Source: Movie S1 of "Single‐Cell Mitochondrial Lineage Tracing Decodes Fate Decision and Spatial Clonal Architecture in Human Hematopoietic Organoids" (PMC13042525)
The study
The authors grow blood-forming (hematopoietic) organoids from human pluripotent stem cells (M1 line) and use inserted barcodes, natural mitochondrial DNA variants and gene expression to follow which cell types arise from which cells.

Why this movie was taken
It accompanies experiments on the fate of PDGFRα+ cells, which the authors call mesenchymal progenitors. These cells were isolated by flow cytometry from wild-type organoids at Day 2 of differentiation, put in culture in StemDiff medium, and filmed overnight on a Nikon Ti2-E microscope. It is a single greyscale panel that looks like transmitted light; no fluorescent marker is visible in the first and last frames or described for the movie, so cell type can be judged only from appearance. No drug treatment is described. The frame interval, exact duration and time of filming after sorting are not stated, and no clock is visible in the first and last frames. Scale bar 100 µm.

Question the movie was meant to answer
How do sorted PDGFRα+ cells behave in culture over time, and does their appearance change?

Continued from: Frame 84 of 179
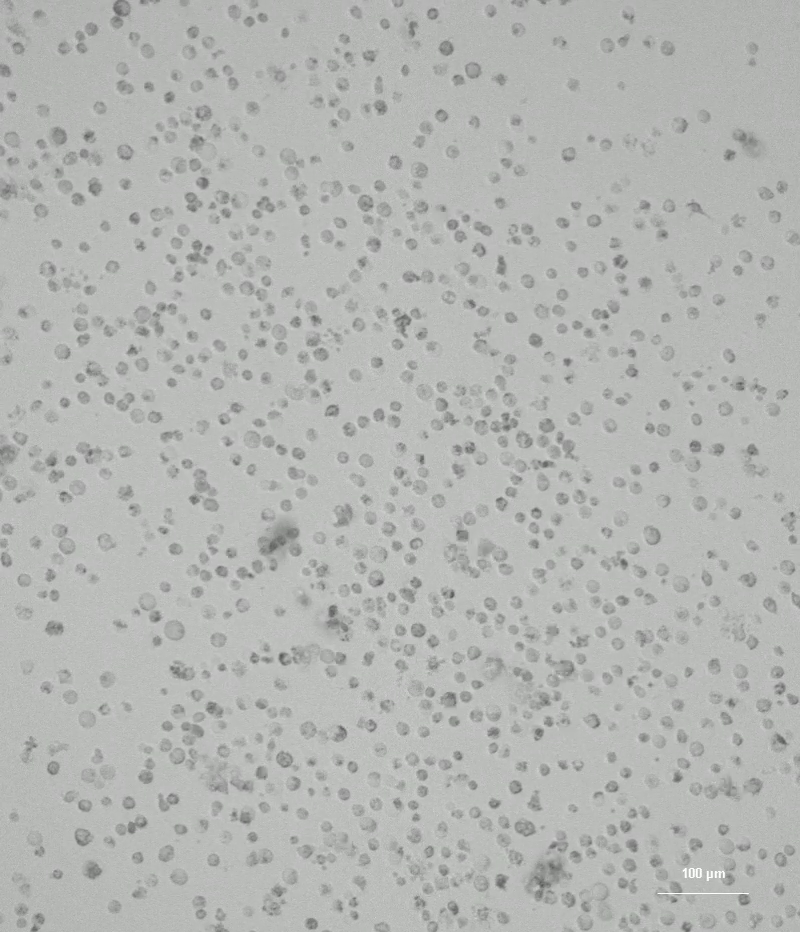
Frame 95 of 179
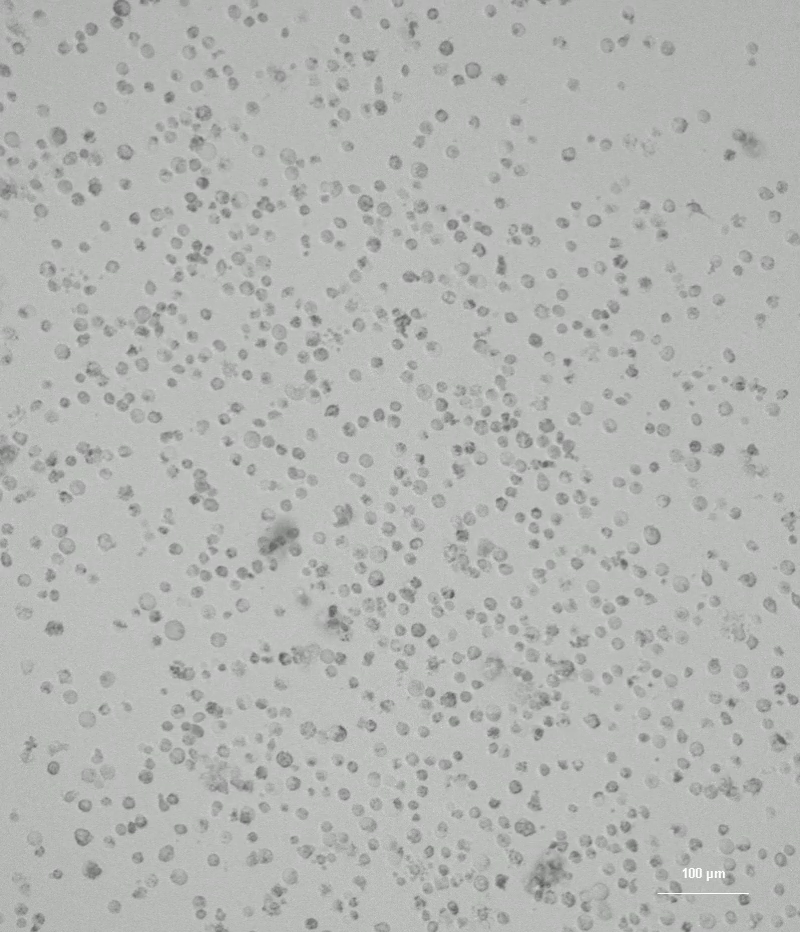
The progenitors did not visibly change over this interval. Most remain round and unspread, and I can follow no new protrusion, division, clustering or fragmentation. The small angular cell toward the right edge keeps its hair-thin tail at about the same length, the pale, angular cells right of the dark aggregate keep their new arrangement, and the ragged clumps near them are no more broken up.

This stillness again extends to the roughest, blebbed-looking cells, so it probably reflects one recorded time point held across these frames rather than a pause in cortical activity. The tail's persistence is therefore not evidence of stable adhesion, and a growing actin protrusion, a retraction fibre and a passive tether all remain possible. The interval adds nothing for or against the reading that deterioration outweighs spreading.

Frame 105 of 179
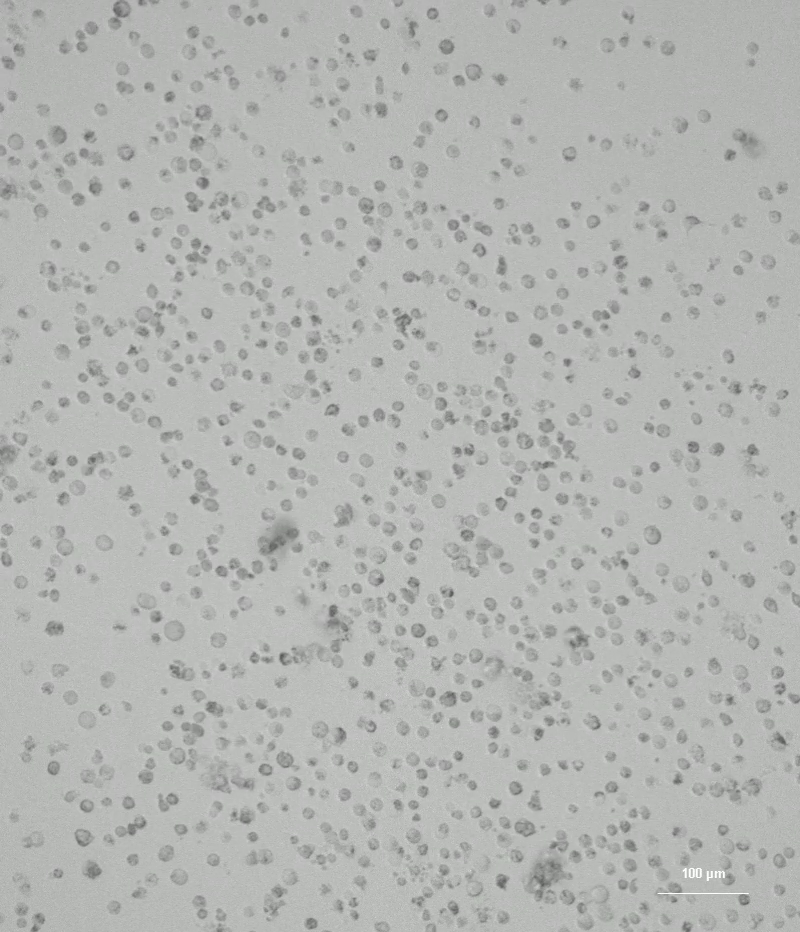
One progenitor now behaves like an attached mesenchymal cell, while others continue to bleb or break up. The tailed cell toward the right edge has moved its body by about 14 µm and drawn out a second process on the side it moved toward, whereas the tip of its first tail has stayed within about 5 µm. A body that moves while a tip stays put suggests the tip is anchored, probably by integrin adhesions, and that the cell is pulling or crawling between two points; passive drift against a tether is a weaker alternative.

Near the top, toward the right, an isolated cell that had begun to roughen is now star-like, which fits strong cortical blebbing or the start of fragmentation. Just right of the dark aggregate, a round cell has become pale and ragged; blebbing or breakdown could do this. In contrast, the large cell well left of the aggregate that had blebbed twice is smooth and round again, so its blebs are reversible.

The ragged clump right of centre has moved again, by about 30 µm, while nearby cells stayed put, suggesting weak anchorage. Most progenitors remain round, with no general move to mesenchymal spreading. These changes arrive in one early step, then hold.

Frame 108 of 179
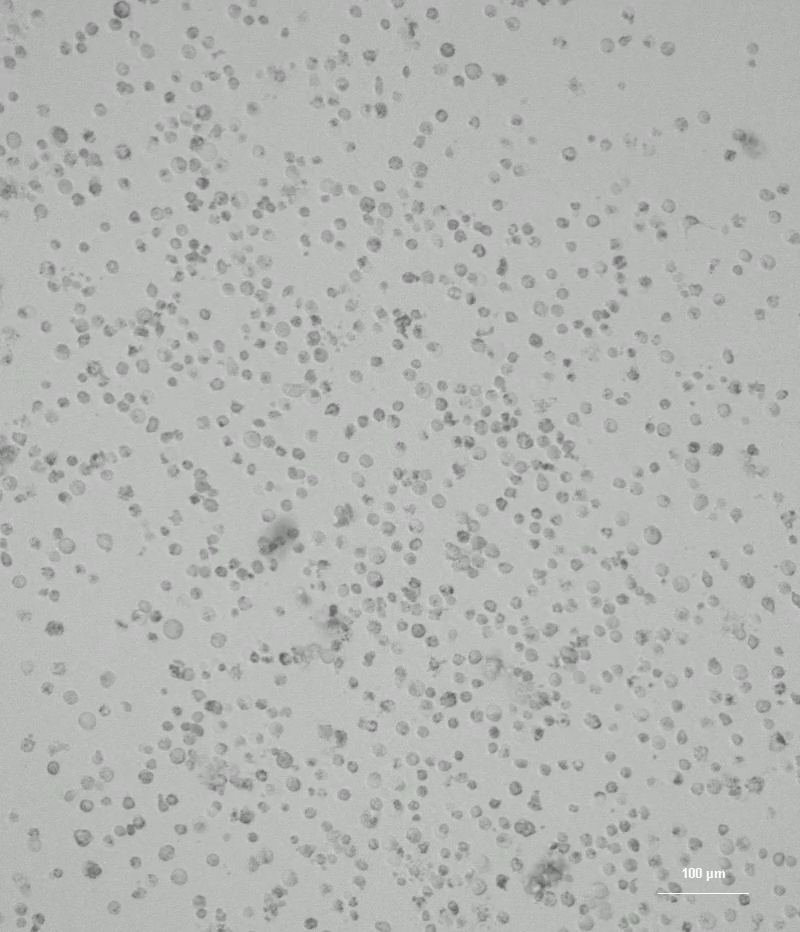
One progenitor now shows clear breakup. The isolated cell near the top, toward the right, which had turned star-like, is paler and spiky, with small granules beyond its margin. Shedding of apoptotic bodies, perhaps followed by leakage of cytoplasm as in secondary necrosis, would lower its contrast this way; reversible blebbing alone now fits less well.

Below the dark aggregate, a large round cell touching a darker neighbour has become a squarish granular patch. Collapse could do this, but so could another round of blebbing, since this cell has lost and regained a round outline before and shows no leading edge.

The ragged clump right of centre has shifted again, by roughly 15–20 µm, and looks looser, as expected if its cells are dying or barely held together. The pale group right of the aggregate has rearranged slightly but keeps its cells in contact. The tailed cell keeps both processes, with its body in the same place, but most progenitors remain round and unspread.

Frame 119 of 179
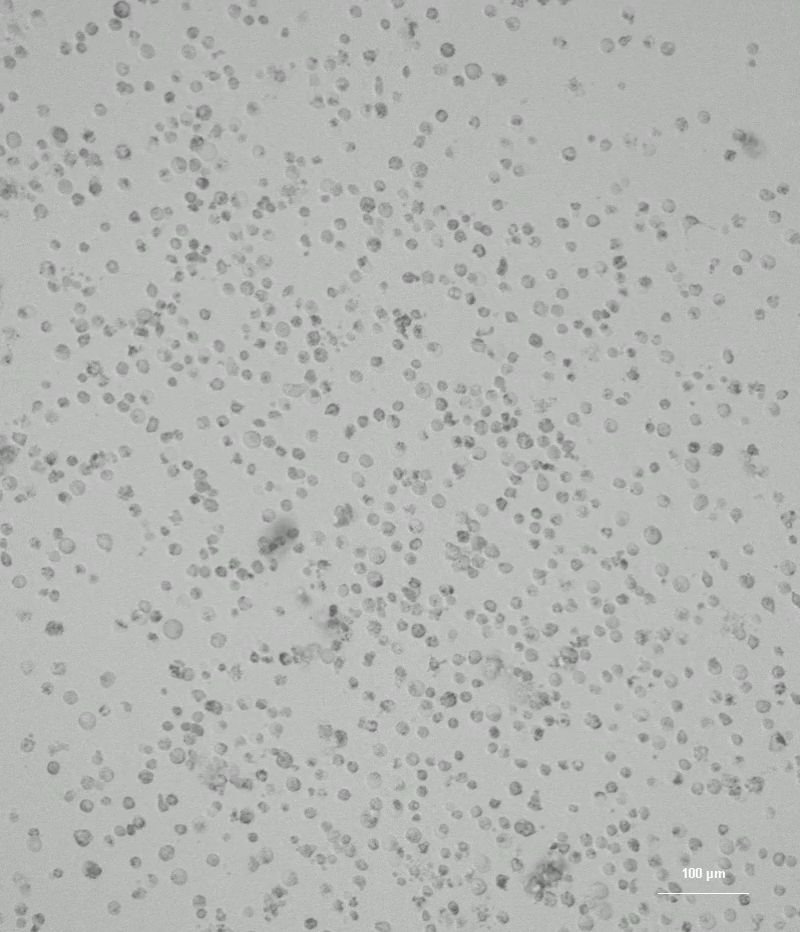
The progenitors did not visibly change over this interval. Most stay round and unspread, and I can follow no new lamellipodium, division, aggregation or fragmentation. The spiky remnant near the top, toward the right, and the squarish granular patch below the dark aggregate keep their form. The tailed cell toward the right edge also keeps its process, and the ragged clump right of centre, which had been moving, stays where it last settled.

Since loosely held clumps and blebbed cells stop at the same moment as intact ones, this is again probably one recorded time point held across the frames. The clump's halt is therefore not evidence of new integrin anchorage, nor does the remnants' persistence show that breakdown has stopped. The reading stands that individual cells are deteriorating without general mesenchymal spreading, but this interval adds no support for it.

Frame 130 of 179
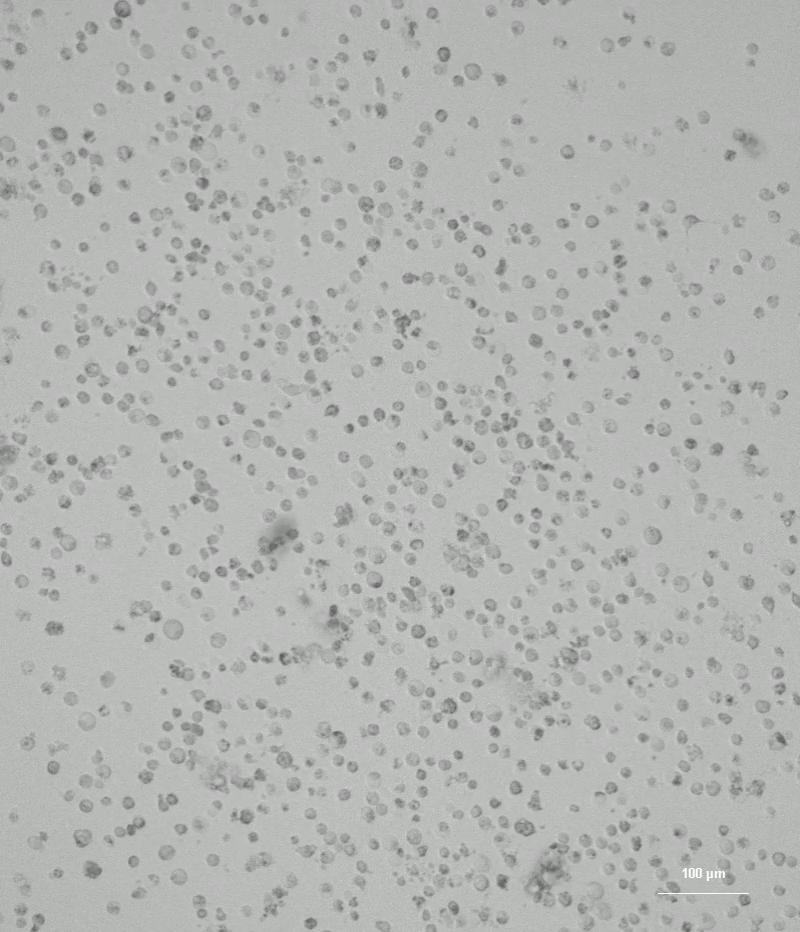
Several progenitors that looked damaged turn out to be changing shape reversibly. Below and right of the dark aggregate, the squarish granular patch is rounder again beside its darker neighbour, and the pale, ragged cell just right of the aggregate has regained a round outline. Neither had therefore collapsed; blebs that retract under a reassembled cortex would explain both. Well left of the aggregate, the large cell that has already blebbed and smoothed twice is lobed for a third time. In human pluripotent cells, cycles of this kind mark live cells that have not attached, while those that stay unattached later die (PMC6414319), so its outcome is open.

One elongated cell also recovers: the pale, compact cell above the aggregate has stretched again into a curved body of about 37 µm, which makes active protrusion more likely than passive distortion. The tailed cell keeps its processes without a broad lamellipodium.

Breakup still goes on elsewhere. The spiky remnant near the top, toward the right, has scattered granules over a wider patch, as a dead cell would. A few large cells, including two at lower left, now have a pale, clear side and a darker cap; a growing blister or vacuole would produce this, as in a swelling, injured cell. These changes come in one early step and then hold, so they give no true speed.

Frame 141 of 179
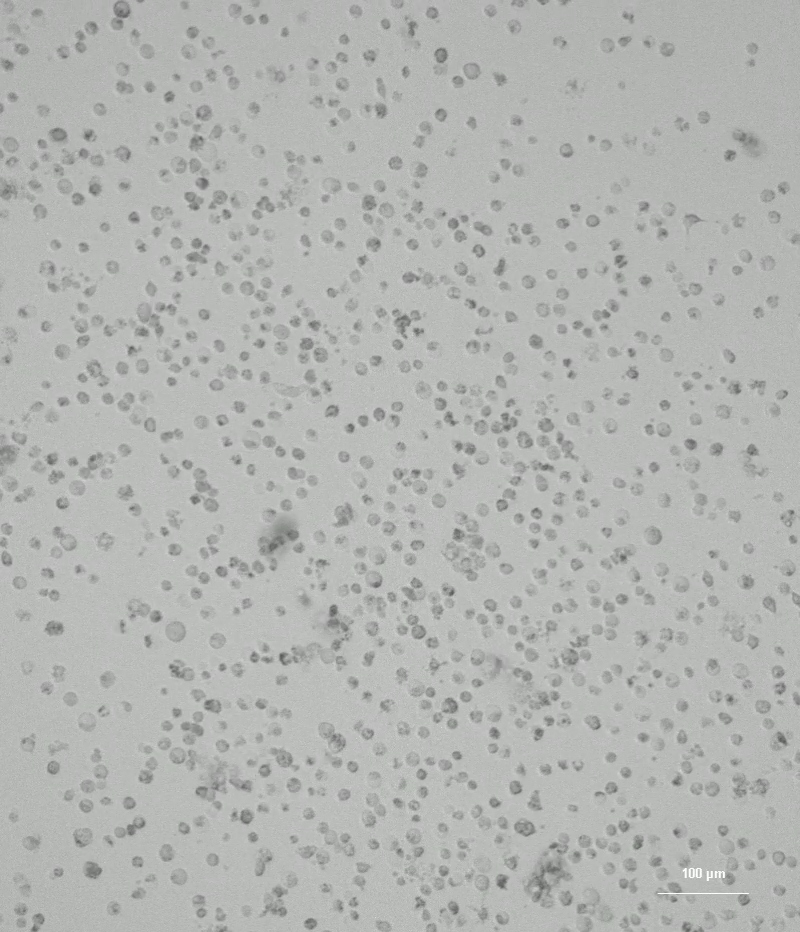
Two progenitors now look attached and protrusive, but the population still has not adopted a spread mesenchymal form. The tailed cell toward the right edge keeps the two processes it has had since its body moved; the right-hand one now reaches farther as a very thin, beaded thread. The pale curved cell above the dark aggregate has lengthened to about 42 µm. Actin-driven protrusion against adhesions would produce both, although retraction between tethered points could draw out similar threads. In the lower left, a granular cell is now narrower; it has been lobed at every update, so this is probably continued blebbing rather than spreading.

Elsewhere anchorage looks weak. A dark pair left of the granular patch below the dark aggregate has gone from its place, and similar dark cells now sit against that patch, about 40 µm away. If these are the same cells, drift and capture by sticky debris is likelier than directed crawling, since most neighbours barely moved. The pale group right of the aggregate has repacked again, yet its cells stay together. All this comes in one early step, then holds.

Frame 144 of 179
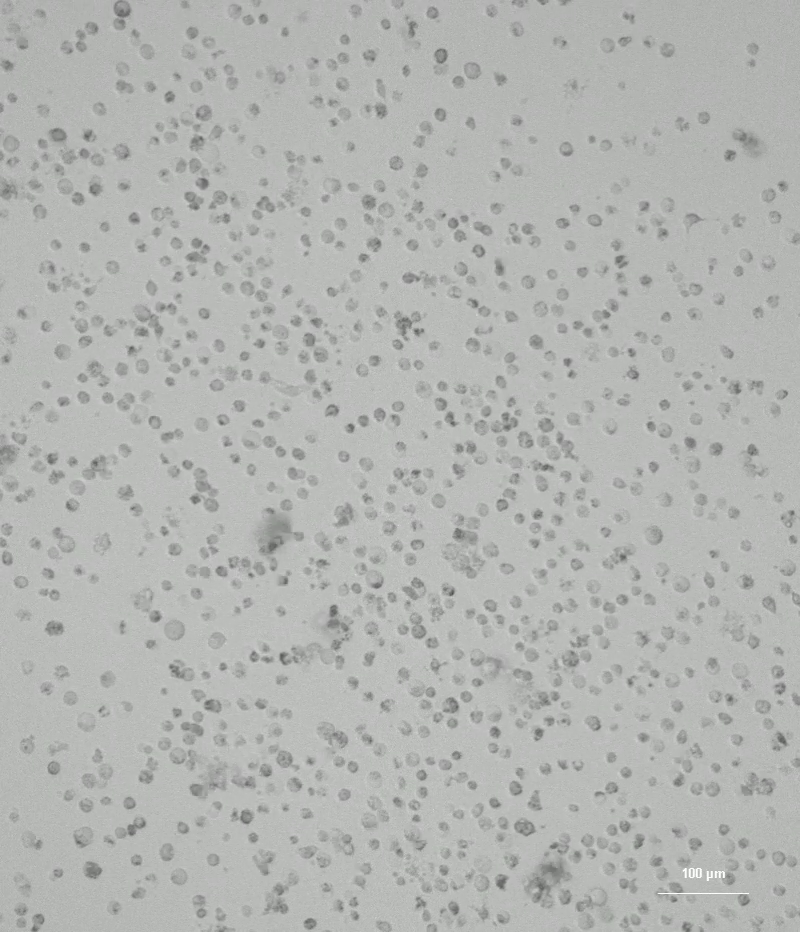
The progenitors remain mostly round and weakly anchored, while the longest spread cell extends further. The pale curved cell above the dark aggregate is now about 47 µm long, and its tapered end reaches a round neighbour. Sustained adhesion with actin-driven extension is the better reading; stretching between cells that stick to it would look similar.

Well left of the aggregate, the repeatedly blebbing large cell is still lobed, and below it the largest cell of a small cluster is a paler, lobed ring. Vigorous blebbing produces both. Either may go on to die, but the first has recovered before, so death is not shown. The narrow granular cell in the lower left is irregular again, in keeping with its earlier blebbing.

The aggregate itself has shifted and turned slightly, so several cells once distinct along its edge are now blurred. It is probably a loosely held clump rocking above the substrate, rather than cells compacting through cadherins. The tailed cell still bears both processes. All this arrives in one late step.

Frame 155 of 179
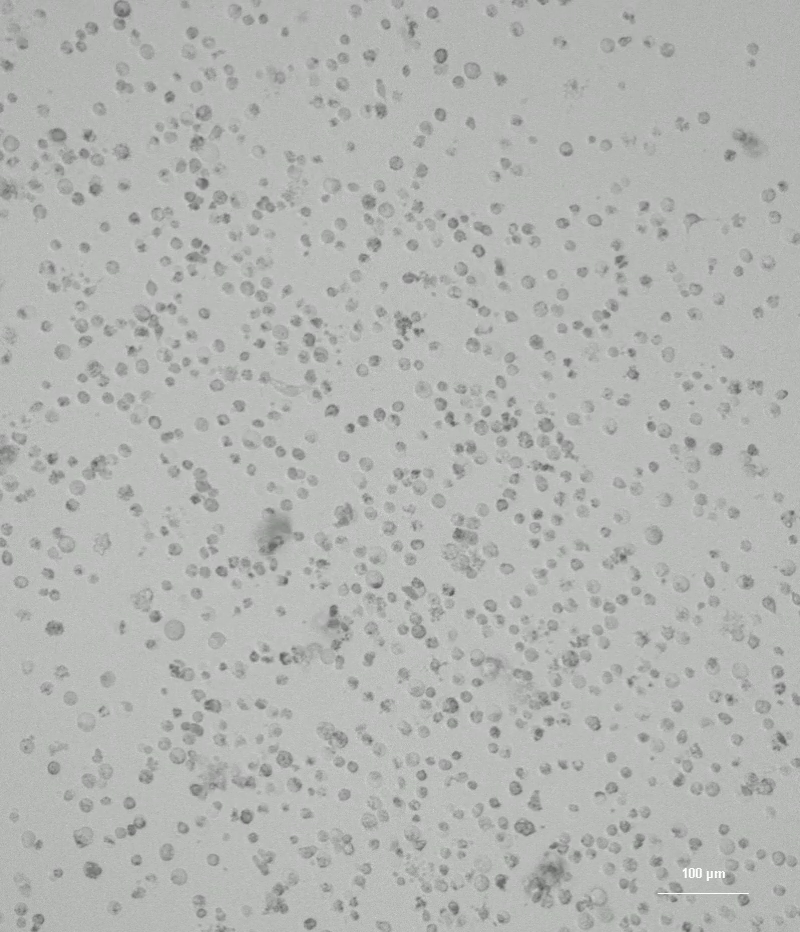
The progenitors did not visibly change over this interval. Most remain round and unspread, and I can follow no new lamellipodium, division, clustering or fragmentation. The tailed cell toward the right edge keeps its angular body and processes, the pale group right of the dark aggregate keeps its packing, and the aggregate, which had just shifted and turned, stays in its new position.

Because this loosely held clump and the rough, blebbed-looking cells are as still as the intact round ones, the frames again probably hold one recorded time point. The aggregate's stillness is therefore not evidence that it has anchored, and the tailed cell's persistence does not show that its adhesions have matured. The reading of piecemeal deterioration without general mesenchymal spreading stands, but gains no support here. How many of the smooth, round cells are alive also remains unknown, since round shape fits both viable, unattached cells and dying ones that have not yet broken up.

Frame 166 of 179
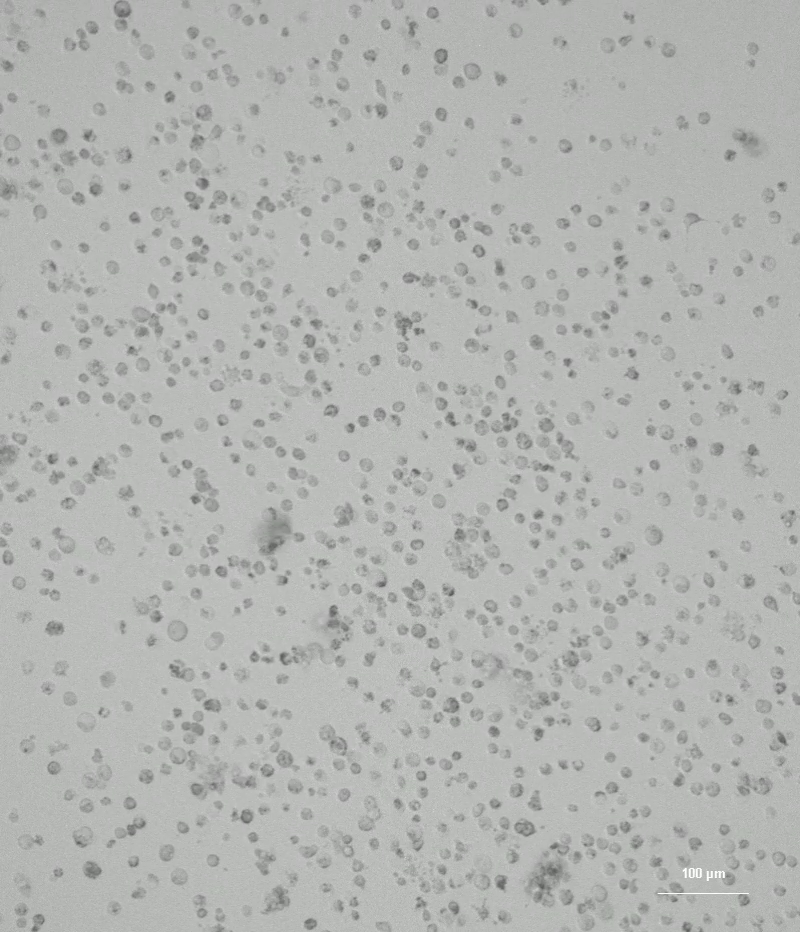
The progenitors take another small step of breakdown and loose rearrangement, and most remain round, separate and unspread. Toward the right edge, a large round cell with a roughened margin has opened into an irregular cluster of granules, probably another apoptotic breakup, and the scattered remains near the top show no recovery. Below and left of the dark aggregate, the pale, lobed cell has become a darker, knobbly cluster beside a paler part, which fits strong blebbing or fragmentation.

Above the aggregate, the pale curved cell has drawn back to about 40 µm, and its tapered end has left the neighbour it touched and bent away. Detachment of that end followed by retraction would explain this; the body stays thin and elongated, so the cell has not collapsed.

The pale group right of the aggregate has repacked once more, though its cells remain together. The tailed cell toward the right edge keeps both processes, so sustained adhesion is plausible, but no broad lamellipodium has formed. These changes come in one early step, then hold.

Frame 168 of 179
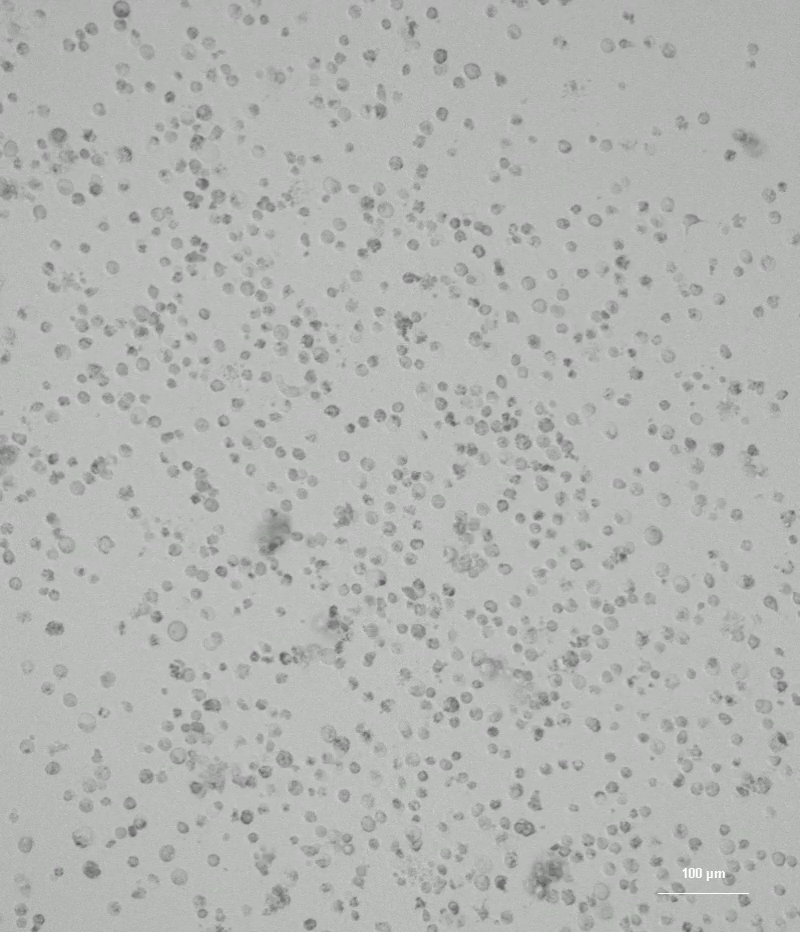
The progenitors continue in the same piecemeal way, while the tailed cell toward the right edge stays in place. Its body and the thick base of its downward process are unchanged, while the far part of the right-hand thread has faded to a detached bead. Thinning and breakage of the outer thread would do this, as would withdrawal of a weakly held tip; the cell as a whole has not retracted.

Below and right of the dark aggregate, a round cell has become ragged; apoptotic blebbing or reversible cortical contraction could look alike. Nearby, a large pale cell with a dense cap has a fainter outline, as a blistered cell losing its contents would. A granular cell nearer the right edge has spread into a spikier patch, continuing its breakup. The pale group right of the aggregate has repacked, with darker bodies at its upper edge, and a lobed cell now lies just above a large smooth one at far left, probably having drifted or settled there. Most progenitors remain round and nearly stationary, without mesenchymal spreading.

